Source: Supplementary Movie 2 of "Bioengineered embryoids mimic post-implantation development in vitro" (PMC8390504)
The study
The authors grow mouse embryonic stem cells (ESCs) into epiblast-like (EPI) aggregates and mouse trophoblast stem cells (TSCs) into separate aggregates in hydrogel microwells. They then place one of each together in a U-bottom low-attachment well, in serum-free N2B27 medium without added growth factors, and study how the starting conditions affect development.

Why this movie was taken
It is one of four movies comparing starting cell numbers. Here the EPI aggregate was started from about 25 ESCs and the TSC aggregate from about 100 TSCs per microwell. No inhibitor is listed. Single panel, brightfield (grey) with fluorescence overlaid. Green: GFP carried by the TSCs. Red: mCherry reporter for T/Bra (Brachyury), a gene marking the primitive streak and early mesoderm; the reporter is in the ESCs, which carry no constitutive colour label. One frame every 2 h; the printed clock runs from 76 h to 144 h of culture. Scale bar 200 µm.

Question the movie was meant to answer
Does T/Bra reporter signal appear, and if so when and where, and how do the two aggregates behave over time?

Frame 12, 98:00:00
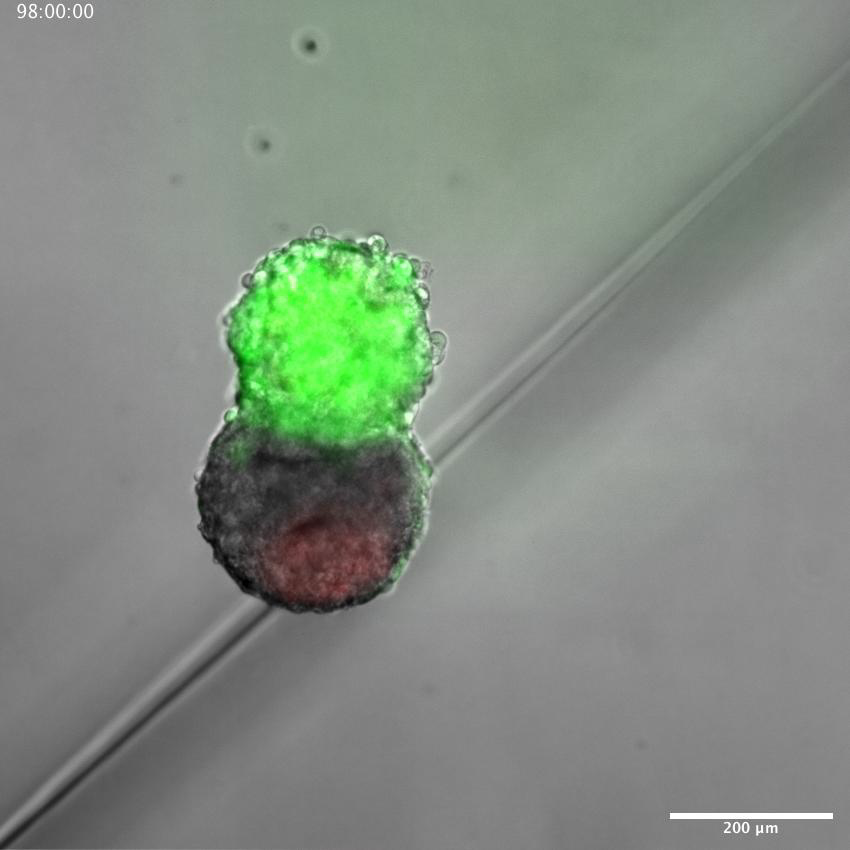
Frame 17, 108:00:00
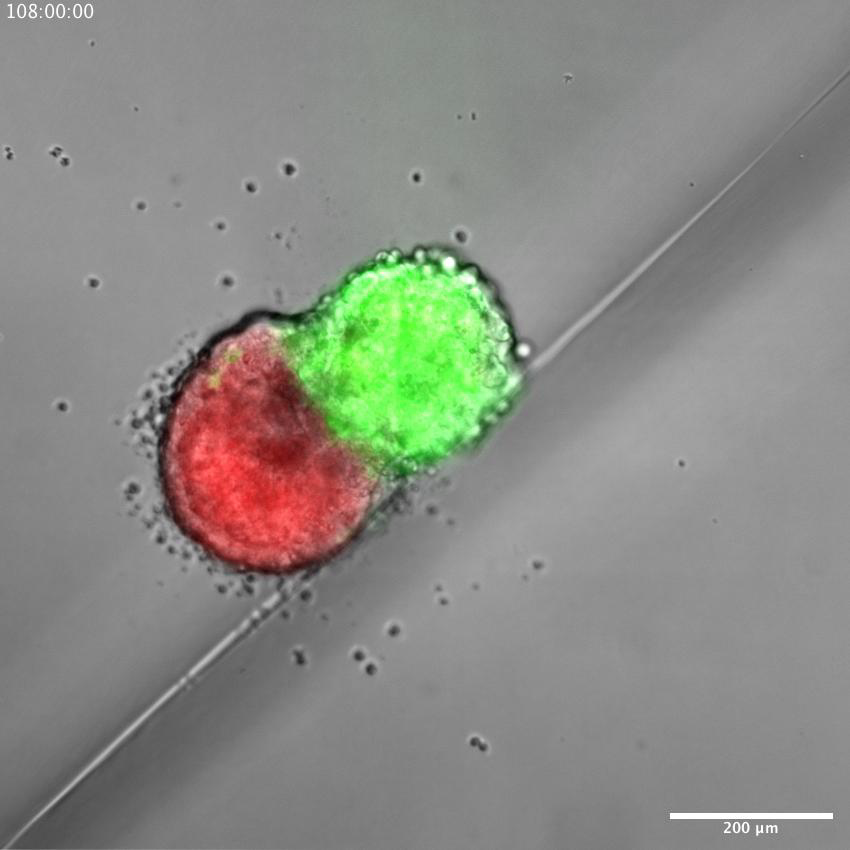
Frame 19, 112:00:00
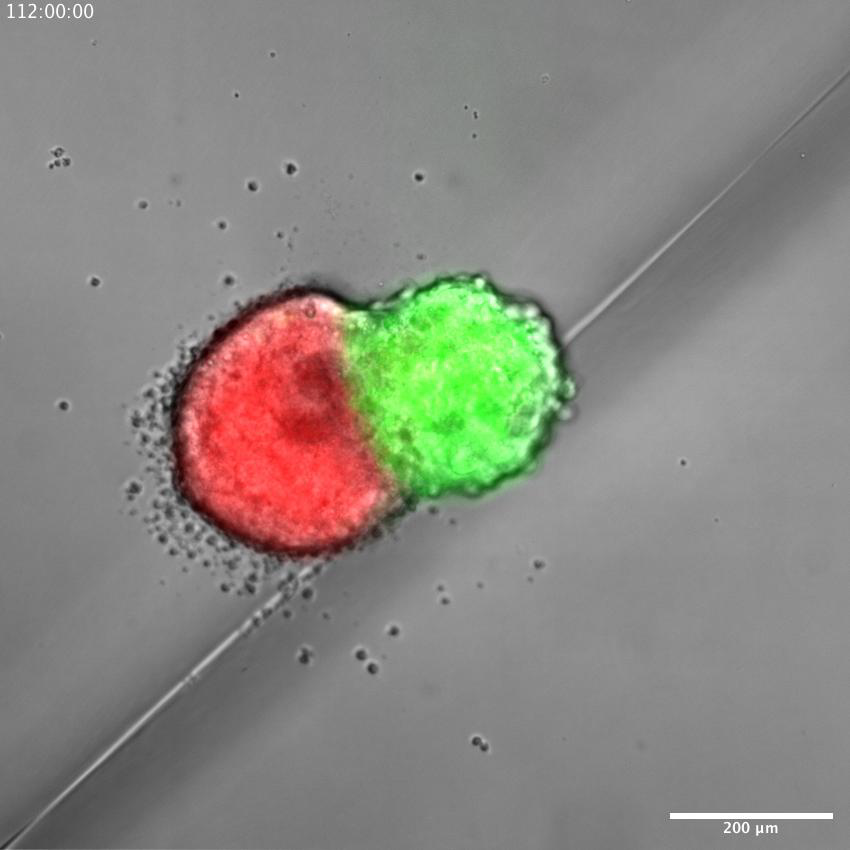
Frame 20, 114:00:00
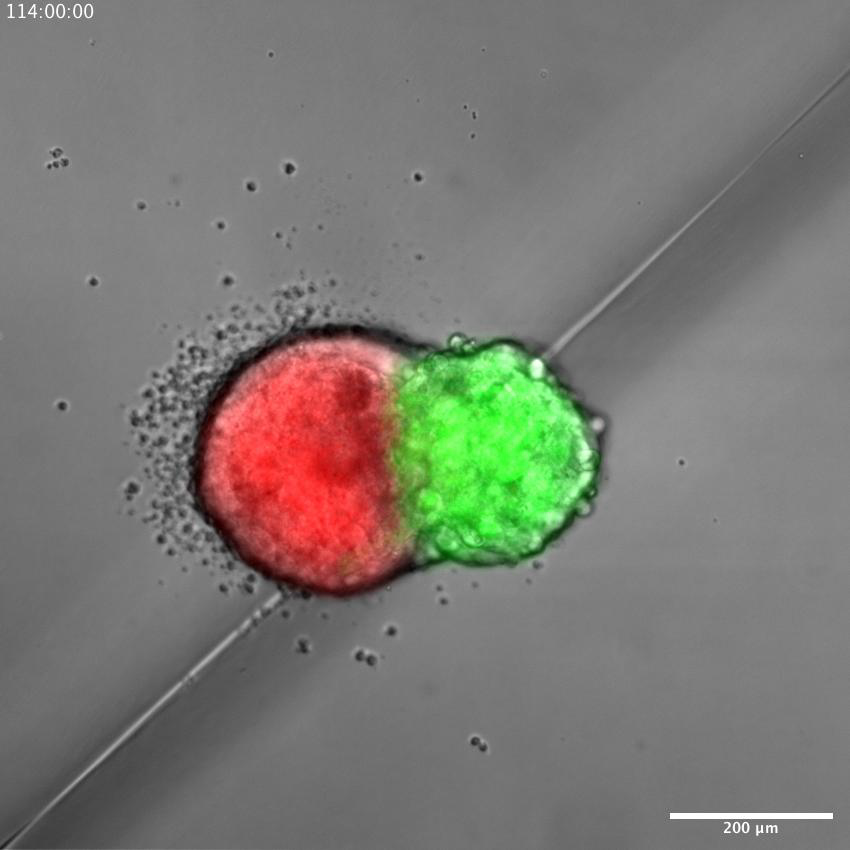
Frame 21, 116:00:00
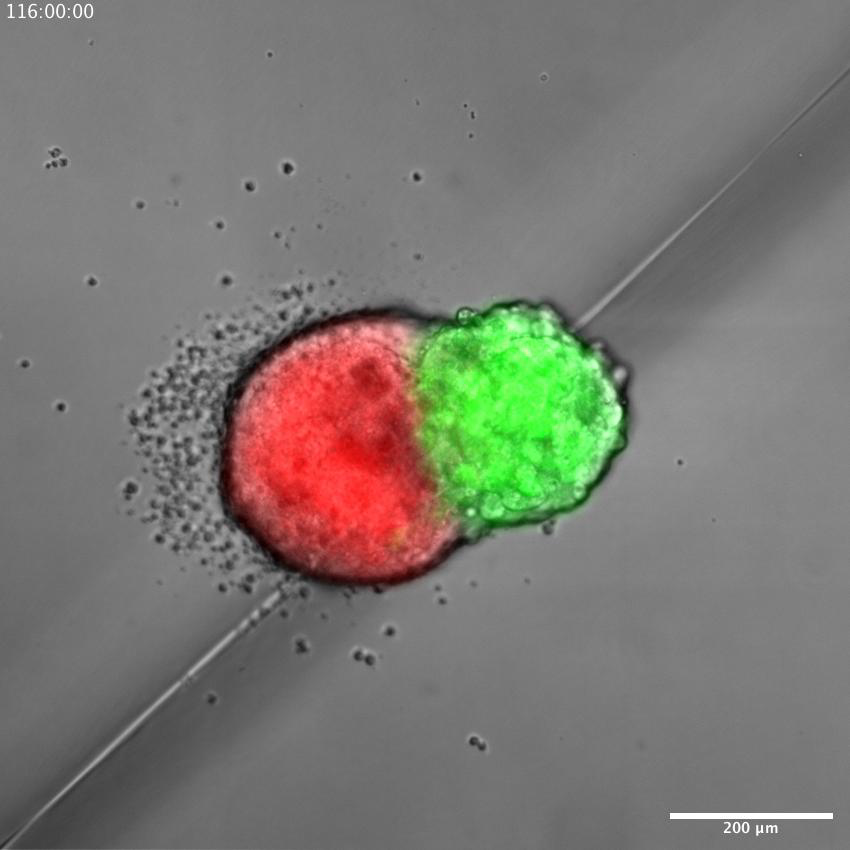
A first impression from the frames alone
First on, first off: T/Bra may run as a pulse of roughly fixed length that sweeps through the EPI tissue. Frames: the far half shows T/Bra reporter first (98-102 h) and tissue beside the junction last (106-112 h). The far pole and adjoining flanks then dim first (from about 122 h, strongly by 128-130 h), while the lobes nearer the TSCs stay bright to 132 h. Onset and loss at the far pole are roughly 24 h apart. Inference: the later 'interior' pattern need not be a new spatial pattern; it could be the tail of a travelling pulse, each cell expressing T/Bra for a set time after activation. Known: streak cells in the embryo express T transiently as many move on to later mesoderm states, and long-lived mCherry makes true loss earlier than seen. Against it: a weak T/Bra-positive wedge persists at the far surface, and the finger beside the TSCs also dims.

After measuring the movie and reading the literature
Mesoderm marker starts and fades at far side
In 2 of 2 movies of small mouse embryoids, the mesoderm reporter came on slightly earlier, and later faded earlier, in tissue far from the trophoblast cells than in tissue beside them; but it lasted longer near the contact, so a pulse of fixed length is not supported, and no single cells were followed.

What cannot be shown comes first. A pulse of fixed length is a claim about single cells, and no cell can be followed in these wide-field movies. At tissue level the fixed length came out against it, in 2 of 2 small-EPI embryoids.

In the embryo, streak cells express Brachyury only for a while, so tissue that turns it on first might lose it first. In Movie 2 no red is present at 96 h; at 98 h it lies in the far half of the EPI body, and tissue beside the trophoblast follows 6-8 h later. The paper's text places first appearance at the interface. Between 120 and 132 h the far outer shell falls from 107 to 30 while the near shell falls from 124 to 95, inside a run without a stage or focus jump. Uniform bleaching would not do this.

Binned by distance from the trophoblast, early-on tissue goes off early in Movie 2 (rho 0.90 at half-maximum) and in Movie 1 (0.70, not significant with five bins; 0.94 and 0.76 at higher thresholds). So the order holds in 2 of 2 movies by this measure. Three measurements go against it: a narrow axial strip in Movie 2 shows no order (0.12), Movie 2 loses it at the 0.7 threshold (0.17), and around the shell Movie 1 is reversed (-0.74). Bins are neighbours, not independent, and the body grows by half during the loss.

Duration is not fixed. On-time rises towards the contact: 21 to 34 h in Movie 2; 28 to at least 39 h in Movie 1, where the three nearest bins had not fallen to half by 144 h. In Movie 3, with larger EPI aggregates, the first site lies beside the contact and brightens for 28 h.

The best reading is broad activation, then restriction that spares tissue beside the trophoblast and the interior. Total red stays flat from 120 to 132 h in Movie 2 while a red-negative rim grows, then falls by a third by 144 h, so both new T-low tissue and real loss may contribute; which one is untested.

The shrinking domain is in the paper for non-epithelialized embryoids. Whole-aggregate Bra::GFP followed by local downregulation is known in gastruloids (PMC4302915), the nearest result. What is left as new is the far-to-near order and longer retention near the contact, in two embryoids. Nuclear tracking in replicate 25-ESC embryoids would decide it.

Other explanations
1. Travelling pulse of roughly fixed length (about 10 percent). For: distance order in 2 of 2; Movie 2 shell order; Movie 2 on-times differ only 1.5-fold. Against: on-time rises towards the contact in 2 of 2 (21 to 34 h; 28 to at least 39 h); Movie 1 flanks reverse; in Movie 3 the first site, beside the contact, brightens from 60 to 203 (95th percentile) between 116 and 144 h instead of fading (larger EPI, so a test of generality only). The deciding test, per-cell timing, cannot be run here. 
2. T-negative cells growing at or moving to the rim, no cell switching off (about 15 percent alone). For: 52 percent growth with flat total. Against: the distal shell falls 3.5-fold in 12 h; total red falls 35 percent from 132 to 144 h, although refocus at 134 h weakens this; clipping hides early loss. 
3. Optics, roll or refocus (about 10 percent alone). For: thin dim edges, clipping, order sensitive to threshold and binning, pose jump right at onset. Against: at equal depth the far side fades more within one steady run in Movie 2.

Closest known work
Nearest: PMC4302915 (opened by passages): Bra::GFP comes on transiently across the whole mouse ESC aggregate, then is restricted to one region by downregulation in individual cells. Differs: no trophoblast aggregate, Activin/Chi added, no onset/offset order. Left as new: only the far-to-near order and longer retention near the trophoblast, in two small-EPI embryoids. 
PMC8390504 (source, opened): same system, decline of domain; order not described. 
PMC6814242 (opened by passages): human micropattern NODAL activity starts at the edge, moves inward, and in some colonies falls at the edge where it started, with little cell movement; a signalling wave, not T/Bra in 3D. 
PMC5702072 (opened by passages): gastruloids show a global transient T/Bra response to Chi that relaxes to a pole; no TSCs. 
PMC9033300 (opened by passages): transient T-Bra in most cells plus tissue flow, a rival cause. 
PMC6176930 (opened by passages): T+ cells placed by geometry and density in 2D.

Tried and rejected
A check printed nothing; rerun faster as a check. Early masks took in the well line (98-102 h) and debris (104-118 h); Movie 1 values in checks carry this flaw and are replaced by a check, which uses local background and red-based masks at 102-118 h (these cannot show red-negative EPI there). Earlier statement that the order vanishes along the axis held only for a narrow strip; distance bins show it, so that was corrected. Movie 1 debris clump still lies in the far bins before 98 h. Movie 7 segmentation failed and my computed hours were wrong; printed clock shows the domain from 144 to beyond 180 h by eye only. Movie 4 before 120 h has a red background and is not used for onset.

